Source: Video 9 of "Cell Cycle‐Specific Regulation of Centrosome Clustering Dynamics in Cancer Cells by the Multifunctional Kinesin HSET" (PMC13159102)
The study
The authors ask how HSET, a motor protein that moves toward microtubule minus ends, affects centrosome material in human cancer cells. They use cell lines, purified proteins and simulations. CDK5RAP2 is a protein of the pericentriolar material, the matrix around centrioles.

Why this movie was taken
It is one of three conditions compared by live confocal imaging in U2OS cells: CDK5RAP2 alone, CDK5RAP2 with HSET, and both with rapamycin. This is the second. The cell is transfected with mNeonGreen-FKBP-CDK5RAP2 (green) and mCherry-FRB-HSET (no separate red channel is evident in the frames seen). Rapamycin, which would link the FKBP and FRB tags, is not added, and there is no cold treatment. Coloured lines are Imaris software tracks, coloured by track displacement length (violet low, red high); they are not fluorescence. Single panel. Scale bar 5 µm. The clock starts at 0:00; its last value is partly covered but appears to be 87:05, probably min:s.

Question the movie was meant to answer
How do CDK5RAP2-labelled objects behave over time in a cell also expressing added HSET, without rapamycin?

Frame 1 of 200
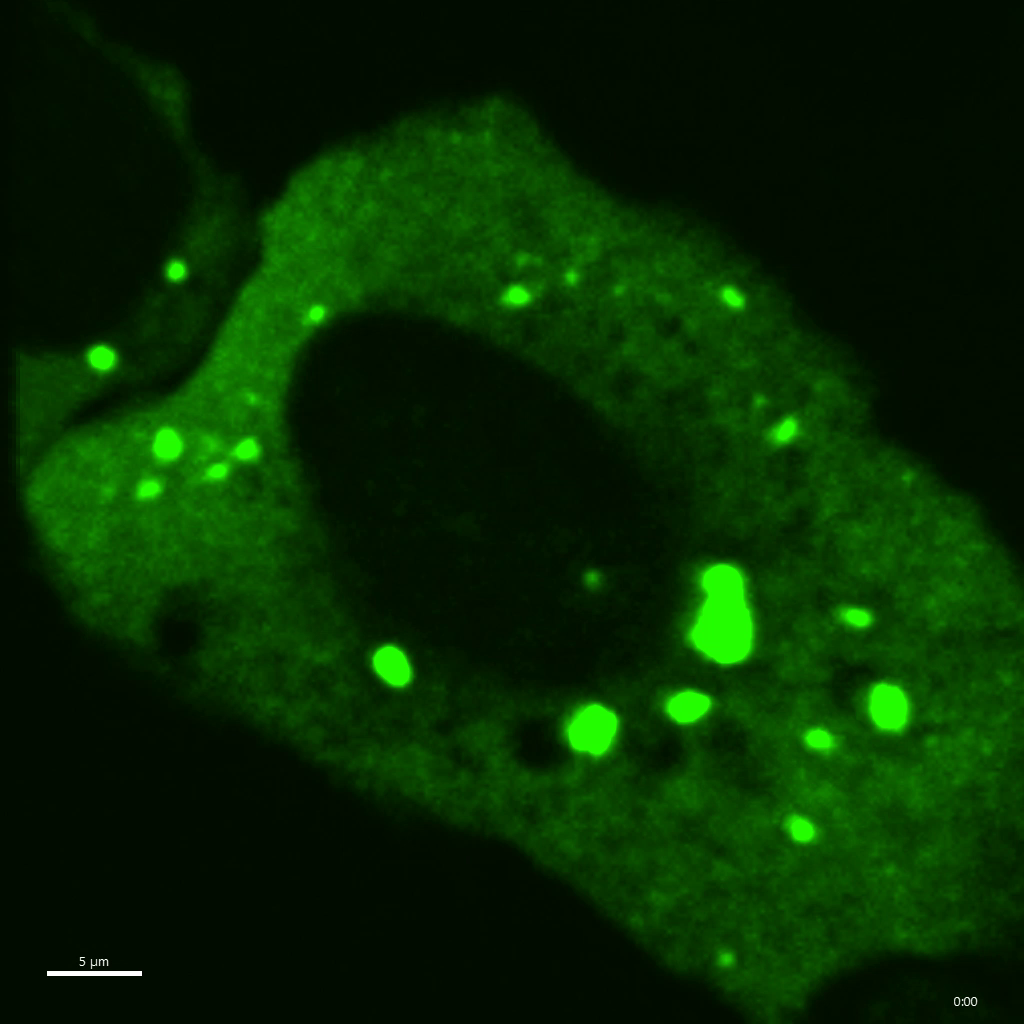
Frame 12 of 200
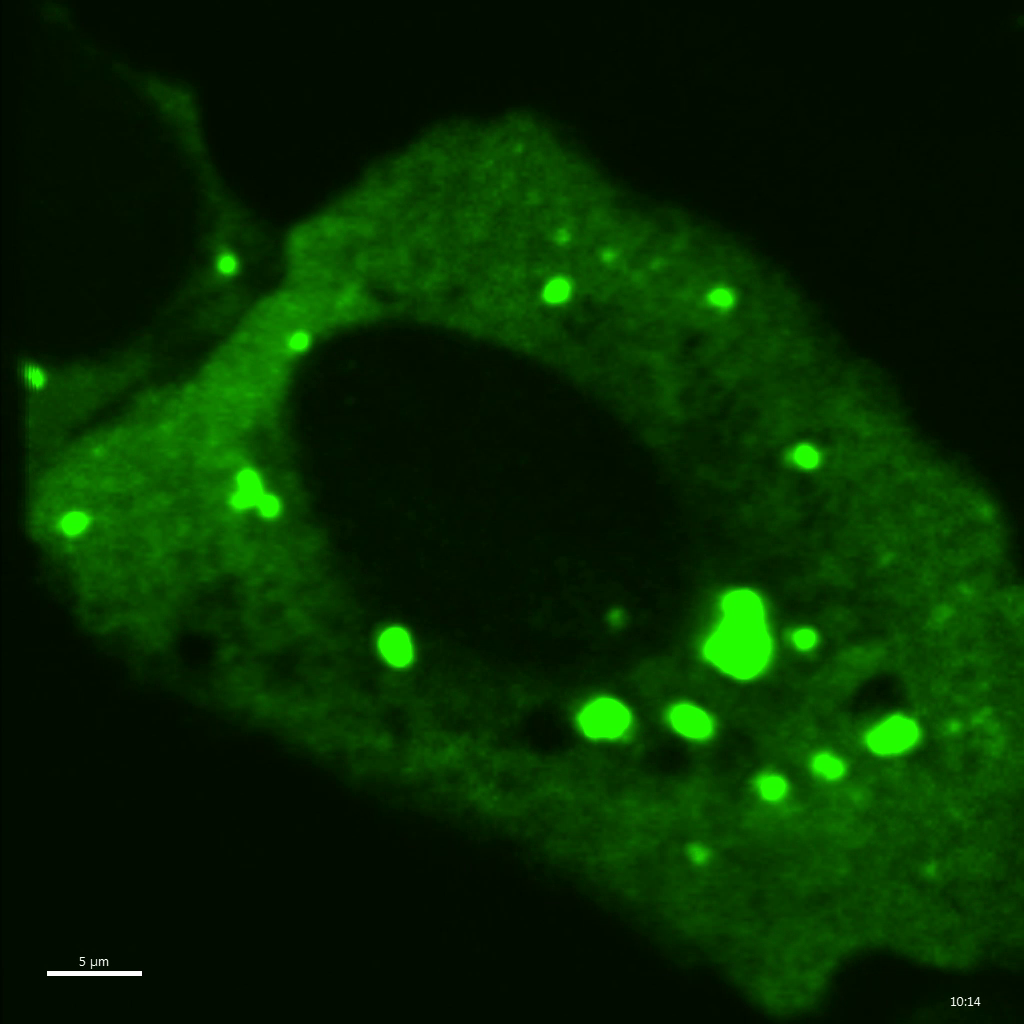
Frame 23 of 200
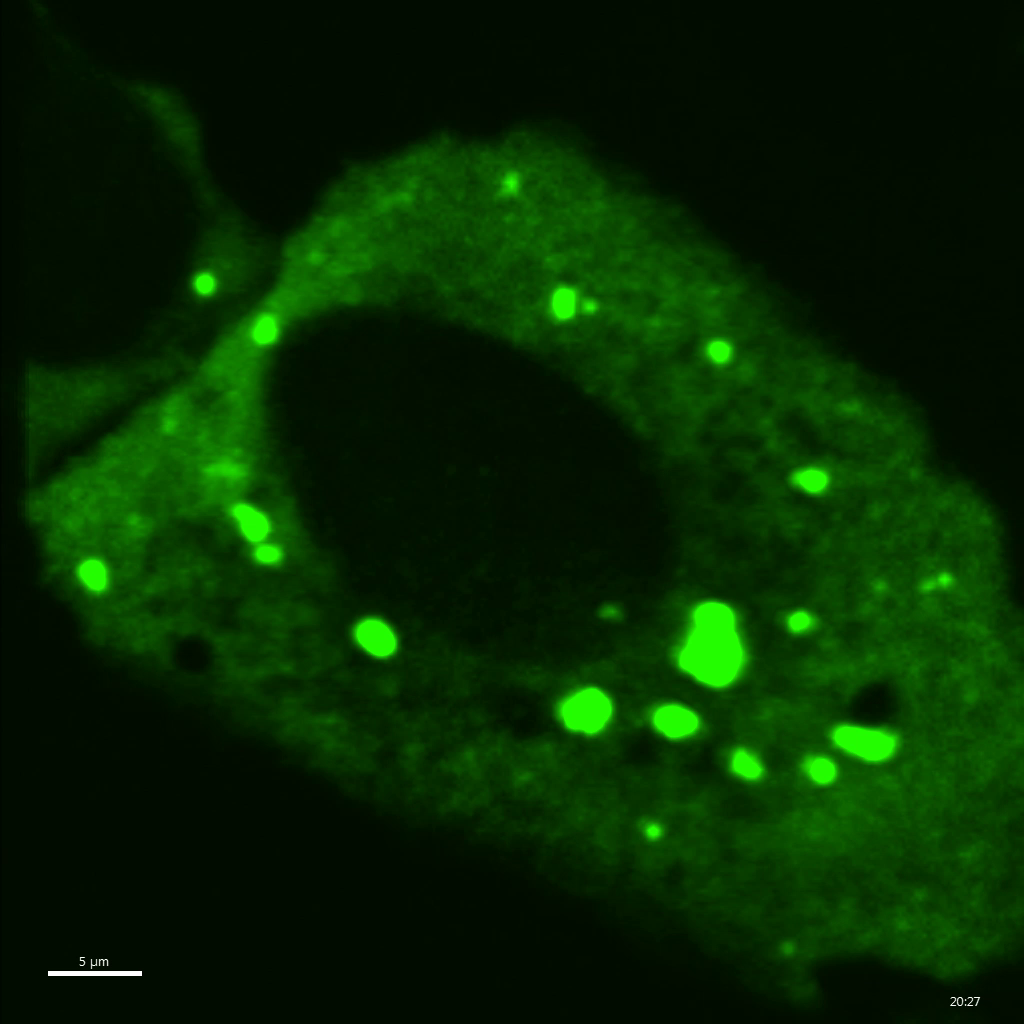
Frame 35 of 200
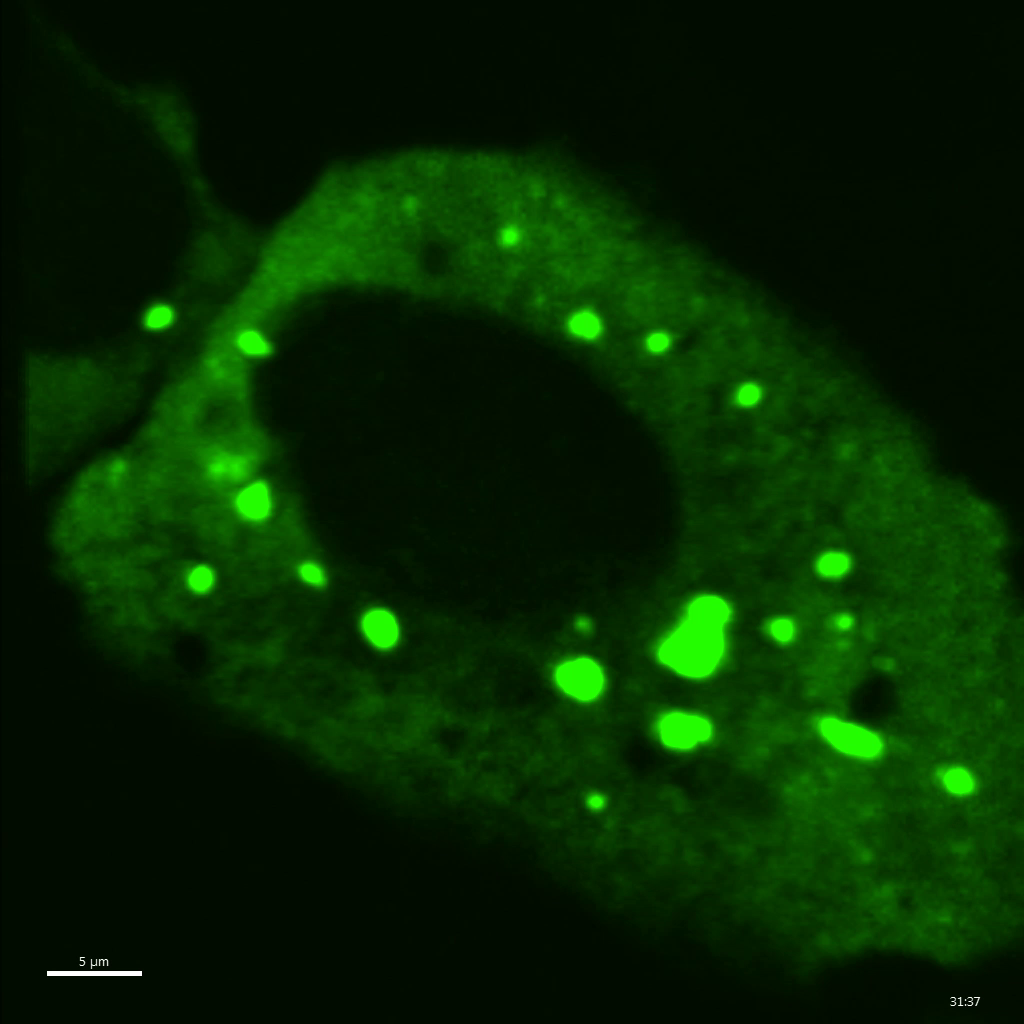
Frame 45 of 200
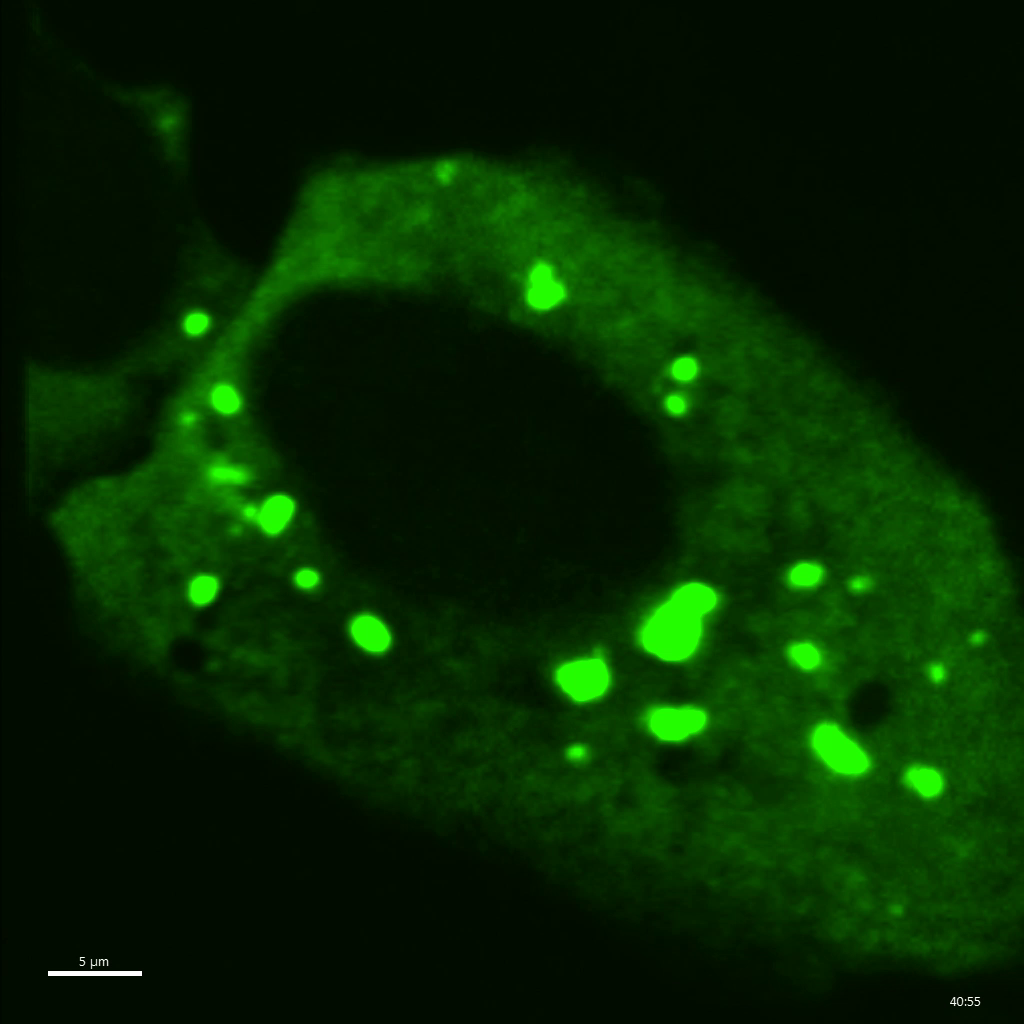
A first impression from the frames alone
The mass tilts slowly for an hour, then swings back and shortens around the loss of a contact. The mass stands nearly upright at frame 1, leans progressively by frames 35-55, and is strongly tilted at 67-74, when the lower body presses on it. By frame 80 the lower body is separate and the mass is again nearly upright, shorter and almost without a waist. Slow loading followed by fast release is what an elastic object under torque or tension would do, with linked microtubules or the moving nucleus as possible sources. Simple liquid relaxation would not be expected to wait an hour and then finish in minutes. The alternatives are rotation out of the plane and absorption of the small satellite at the same time.

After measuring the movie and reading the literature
Protein mass tilts, stretches, then quickly shortens
In one cell, a large clump of centrosome protein beside the nucleus leaned over and lengthened during about 70 minutes, then turned back about 20 degrees and shortened by about 12% within three minutes; it was already leaning before a neighbouring clump touched it, and quick shape changes of this relative size also occur in smaller clumps, including in a cell without the added motor.

The question is whether an overexpressed CDK5RAP2 focus behaves like an elastic body loaded by a neighbour and released when the contact fails. The decisive tests (unclipped z-stacks, laser cutting, microtubule removal) cannot be run here, so the cause stays untested. There is one event in one body.

The movement is real. The large two-lobed body leaned from about 5° to 46°, in steps, mainly at frames 30-45 and 61-68. Between frames 75 and 78, about 2.8 min, it turned back 20° and shortened from 4.6 to 4.0 µm, its largest three-frame change in shape and angle. It did not return upright: it then averaged 23-29°, close to its lean at frames 31-60.

The proposed loading fails on timing. The lower body touched at frames 69-74. Lean and length were already near their late values at frames 66-68 and did not change on contact. The bridge began to fail at frames 74-75, and the mass kept its lean and most of its length to frame 76. Separation could still have helped trigger the shortening, but that is one coincidence.

What remains is re-elongation, aspect 1.42 to about 1.8 without fusion, then faster retraction. Slow rise then fast fall is flagged in 4 of 15 large bodies here, 2 of 6 with CDK5RAP2 alone and 0 of 3 with rapamycin, one cell each. Losses of 18% or more occur in 9, 4 and 5 bodies respectively. Added HSET is therefore not required. The comparison is imperfect: most of those bodies are smaller and noisier, few were checked by eye, and the clearest one retracted just after a neighbour came close.

Depth is open. Length fell 12%, width rose 6% and area fell 6%, which suits in-plane rounding, but the width change is below resolution and a tipping pear could look similar. Outline area also fell by 24% over the movie. Pressing by the nucleus is a weaker idea: the lean neared the envelope direction by frames 73-76, yet the mismatch had first grown, and the swing back came at unchanged distance. The nucleus turned smoothly the other way.

The source paper already says these foci are confined, deform, and are 93.8% immobile (Figure 5). It shows what appears to be this cell in Figure 6B without analysing shape; Figure S10 images were not opened. A related paper reports solid-like interphase CDK5RAP2 and irregular aggregates. What is new is only one body's time course, a detailed instance of known deformability.

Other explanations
Shares overlap; they are not a partition.

1. Contact-loaded elastic recoil (the first reader's idea), about 8%. For: the fast step follows the start of bridge failure by 2-3 frames, before the bridge level reached background; width rose as length fell; the right-hand body also retracted after a close approach. Against: lean was 36-48° and length 89-93 px at f62-68, before contact; neither changed on contact; contact lasted about 6 frames; the lean was still 45-46° and length 85-87 px at f75-76; the body did not return to its starting angle. n = 1 event.

2. Tipping out of the plane or focus change as main cause of the fast step, about 35%. For: z-stacks were taken but whether the movie is a slice or projection is not stated; the outline area fell 4402 to 3341 px over the movie while a control body stayed 1831 to 1770, so constant volume does not hold over the whole movie. Against: from f73-76 to f77-80 length fell 12%, width rose 6%, area fell 6%, L x W² 216 to 213, which fits in-plane rounding. But the width change is about 3 px (0.15 µm), below resolution, and a tipping pear could mimic it. Neighbours held their area at f75-78, so a global focus jump is unlikely.

3. Pressing or torque from the nucleus for the slow lean, about 15%. For: from f21-30 to f73-76 the centre-to-envelope distance fell 73 to 45 px, width fell 59 to 49 px and lean approached the envelope tangent (8° against 38°, to 46° against 51°). Against: at f1-10 the distance was already 55 px with only 5° lean, and the mismatch to the tangent first grew from 14° to 30°; the nucleus turns smoothly 39° to 12° in the opposite sense; the swing back came at unchanged distance (45 to 46 px).

4. Absorption of the satellite, under 5%: it is tiny and faintly visible at f77-79, when the mass had already shortened.

5. Newtonian relaxation alone, under 5%: it does not explain re-elongation from 1.42 to 1.8 without fusion.

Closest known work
Nearest: PMC13159102 (source, opened): same foci; reports that they deform and are nearly immobile inside. What is left as new is only the time course of lean and length for one body.
PMC12148038 (opened, passages): CDK5RAP2/CEP215 is solid-like at interphase centrosomes; overexpressed protein forms aggregates of diverse shapes; light-induced clusters relax after fusion. Differs: no re-elongation or rotation in the passages read.
PMC12273628 (opened, passages): CDK5RAP2 scaffolds with HSET in vitro cluster through stable microtubule bridges without complete constriction and fusion; aspect ratio unchanged. Differs: no cells, no recoil.
PMC8514506 (opened, passages): fusion of condensates is governed by shear relaxation, 0.03-1.8 s at R = 3 µm. Differs: in vitro, other proteins.
Not opened, abstracts only: PMC7147112 (centrosomes deformed and fractured by microtubule forces at mitotic exit, C. elegans), PMC12677620 (PLK-1 tunes PCM scaffold viscoelasticity), PMC12101784 (model of elastic cargo stretched by motors).

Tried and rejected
A first tracker locked on the lower body. A split failed in a check and at f71-74; a check split all but the duplicate f71-72, which were excluded from phase means. A first nuclear segmentation gave no output and was redone. Simple co-rotation with the nucleus: rejected, opposite sense. Whole-field focus or drift jump at f75-78: unlikely, neighbours keep their area. Satellite absorption: rejected on timing and size. The excursion detector counts overlapping windows in one body more than once; body counts are safer than event counts.

